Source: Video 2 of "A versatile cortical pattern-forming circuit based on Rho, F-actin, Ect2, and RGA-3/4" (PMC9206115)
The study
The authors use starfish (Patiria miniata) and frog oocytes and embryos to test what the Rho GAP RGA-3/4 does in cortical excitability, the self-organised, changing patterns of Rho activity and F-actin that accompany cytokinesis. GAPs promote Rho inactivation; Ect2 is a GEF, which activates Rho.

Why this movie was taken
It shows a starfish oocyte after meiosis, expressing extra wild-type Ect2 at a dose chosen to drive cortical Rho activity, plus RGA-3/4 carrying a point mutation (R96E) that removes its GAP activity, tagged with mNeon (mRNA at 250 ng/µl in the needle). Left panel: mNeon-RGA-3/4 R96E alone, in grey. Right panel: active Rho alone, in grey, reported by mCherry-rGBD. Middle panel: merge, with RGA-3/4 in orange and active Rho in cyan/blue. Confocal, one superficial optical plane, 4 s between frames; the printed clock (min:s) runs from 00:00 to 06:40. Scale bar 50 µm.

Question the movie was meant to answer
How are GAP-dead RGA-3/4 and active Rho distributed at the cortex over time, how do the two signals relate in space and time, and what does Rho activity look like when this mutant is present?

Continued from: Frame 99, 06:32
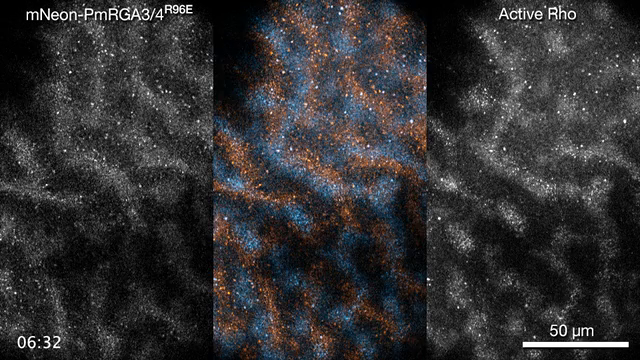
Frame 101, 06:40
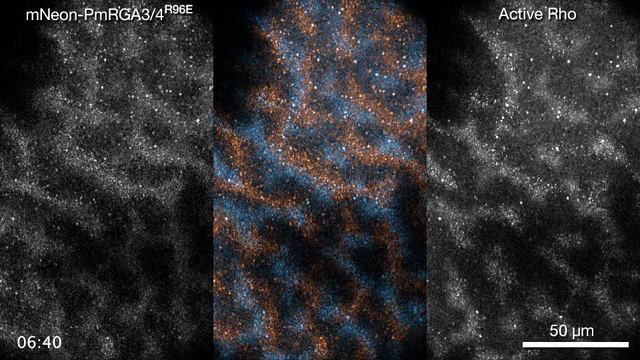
The cortex is caught mid-transition, with inhibition eroding active Rho from behind while its leading edges still advance. Over these 8 s the long central Rho band narrows and shifts about 2 µm toward the low-Rho half, as RGA-3/4 R96E strengthens along its rear. The broad Rho pocket at its tip is invaded by mutant by 06:40, leaving Rho mainly on the side facing the dark cortex. The overlap shows the hand-over in progress, before Rho has fully shut off.

Below the neighbouring mutant band, dark cortex gains diffuse Rho and links to the short oblique segment. Farther into the low-Rho half, a thin Rho strip persists between two still-silent patches.

The movie ends with waves still running, after about six and a half cycles of roughly 61 s, with no change in period or in the Rho-to-mutant lag. The low-Rho half has lost almost half its signal in both channels, mostly an optical loss as focus drifts, so its larger dark gaps do not show weaker excitability. Mutant recruitment therefore tracks Rho history without GAP activity, and Rho still cycles, presumably through endogenous RGA-3/4 or other GAPs. Whether the mutant alters wave strength or order requires comparison with Ect2 alone and with wild-type RGA-3/4.

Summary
The oocyte cortex behaves as a sheet of local Rho cycles. At each site Rho activates, the GAP-dead RGA-3/4 arrives 12–16 s later, both signals fall, the cortex stays low in both for about 20 s, and Rho fires again. The cycle takes about 61 s, so the movie holds about six and a half cycles. Nine in ten local intervals lie between 52 and 68 s, in the bright and the low-Rho half alike. The pattern also repeats in space: 02:00 resembles 01:00, and an arch re-forms at one place at 02:00, 03:00, 04:00, 05:00 and 06:04. Fronts about 20 µm apart move at about 0.4 µm/s. In the centre they run toward the low-Rho half and meet opposing fronts at its border, where both end; other fronts run the opposite way. Waves are still running at 06:40. Self-amplifying Rho activation and delayed, F-actin-dependent inhibition, known from other work (PMC4905281), explain this cycle. F-actin recruits RGA-3/4 in such systems (PMC12324453), and endogenous RGA-3/4 or other GAPs presumably turn Rho off; none of these is imaged.

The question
The movie answers this partly. Distribution and relationship are clear: both proteins form moving cortical bands, roughly 10 µm wide for Rho, which overlap at their borders but are largely offset. Rho leads and the mutant follows, as 00:00–00:16, 01:40–02:00 and 06:32–06:40 show. Cortex with high Rho almost never carried high mutant 12–20 s before. Patterned recruitment of RGA-3/4 therefore does not need its own GAP activity. With the mutant present, Rho activity appears as regular waves that switch off fully and recur. Companion recordings from the same paper, one oocyte each, give context. With wild-type RGA-3/4 at 75 and 200 ng/µl the period is about 58 and 55 s and the lag about 14 s; at 25 ng/µl they are about 110 and 24 s. The authors label 200 ng/µl wild type as suppressing waves, whereas waves persist here at 250 ng/µl mutant, as expected if suppression needs GAP activity. Ect2 and protein levels may differ between these cells, so a fair test needs matched doses, several oocytes, and wave amplitude on one intensity scale.

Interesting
Fronts circle fixed points. Around some sites Rho passes through every phase once per minute in the same sense, and many such centres stay within a few micrometres for the whole movie. Arches and hooks recur at fixed places, so they are probably parts of this rotation more than chance meetings of patches. I am fairly sure of the recurrence, moderately sure of the rotation. Test: reset all cortex at once with a pulse of optogenetic Rho activation or inhibition, and see whether the centres return to the same places.

The clock is steady. A patch that looks long silent (03:50–04:15) and one that seems to re-fire at once (05:57–06:17) were dark for about 25 and 20 s; the dark interval ranges from about 12 to 28 s. Recovery may therefore set a nearly uniform period. I am fairly sure of the timing, not of the cause. Test: image F-actin and endogenous RGA-3/4, then slow actin disassembly and see whether the dark interval lengthens.

The period here is close to that with 75 ng/µl wild type and shorter than that at 25 ng/µl. The GAP-dead protein may not be wholly inert, or this oocyte may simply have had different Ect2 or temperature. I am unsure. Test: dose the mutant at constant Ect2 and measure the period.

The low-Rho half loses almost half its signal in both channels, then brightens in both within one frame at 01:08, 02:56 and 04:56. Its dark gaps mostly reflect focus on a curved cell, since it cycles on the same clock. I am fairly sure. Test: z-stacks with a membrane marker.

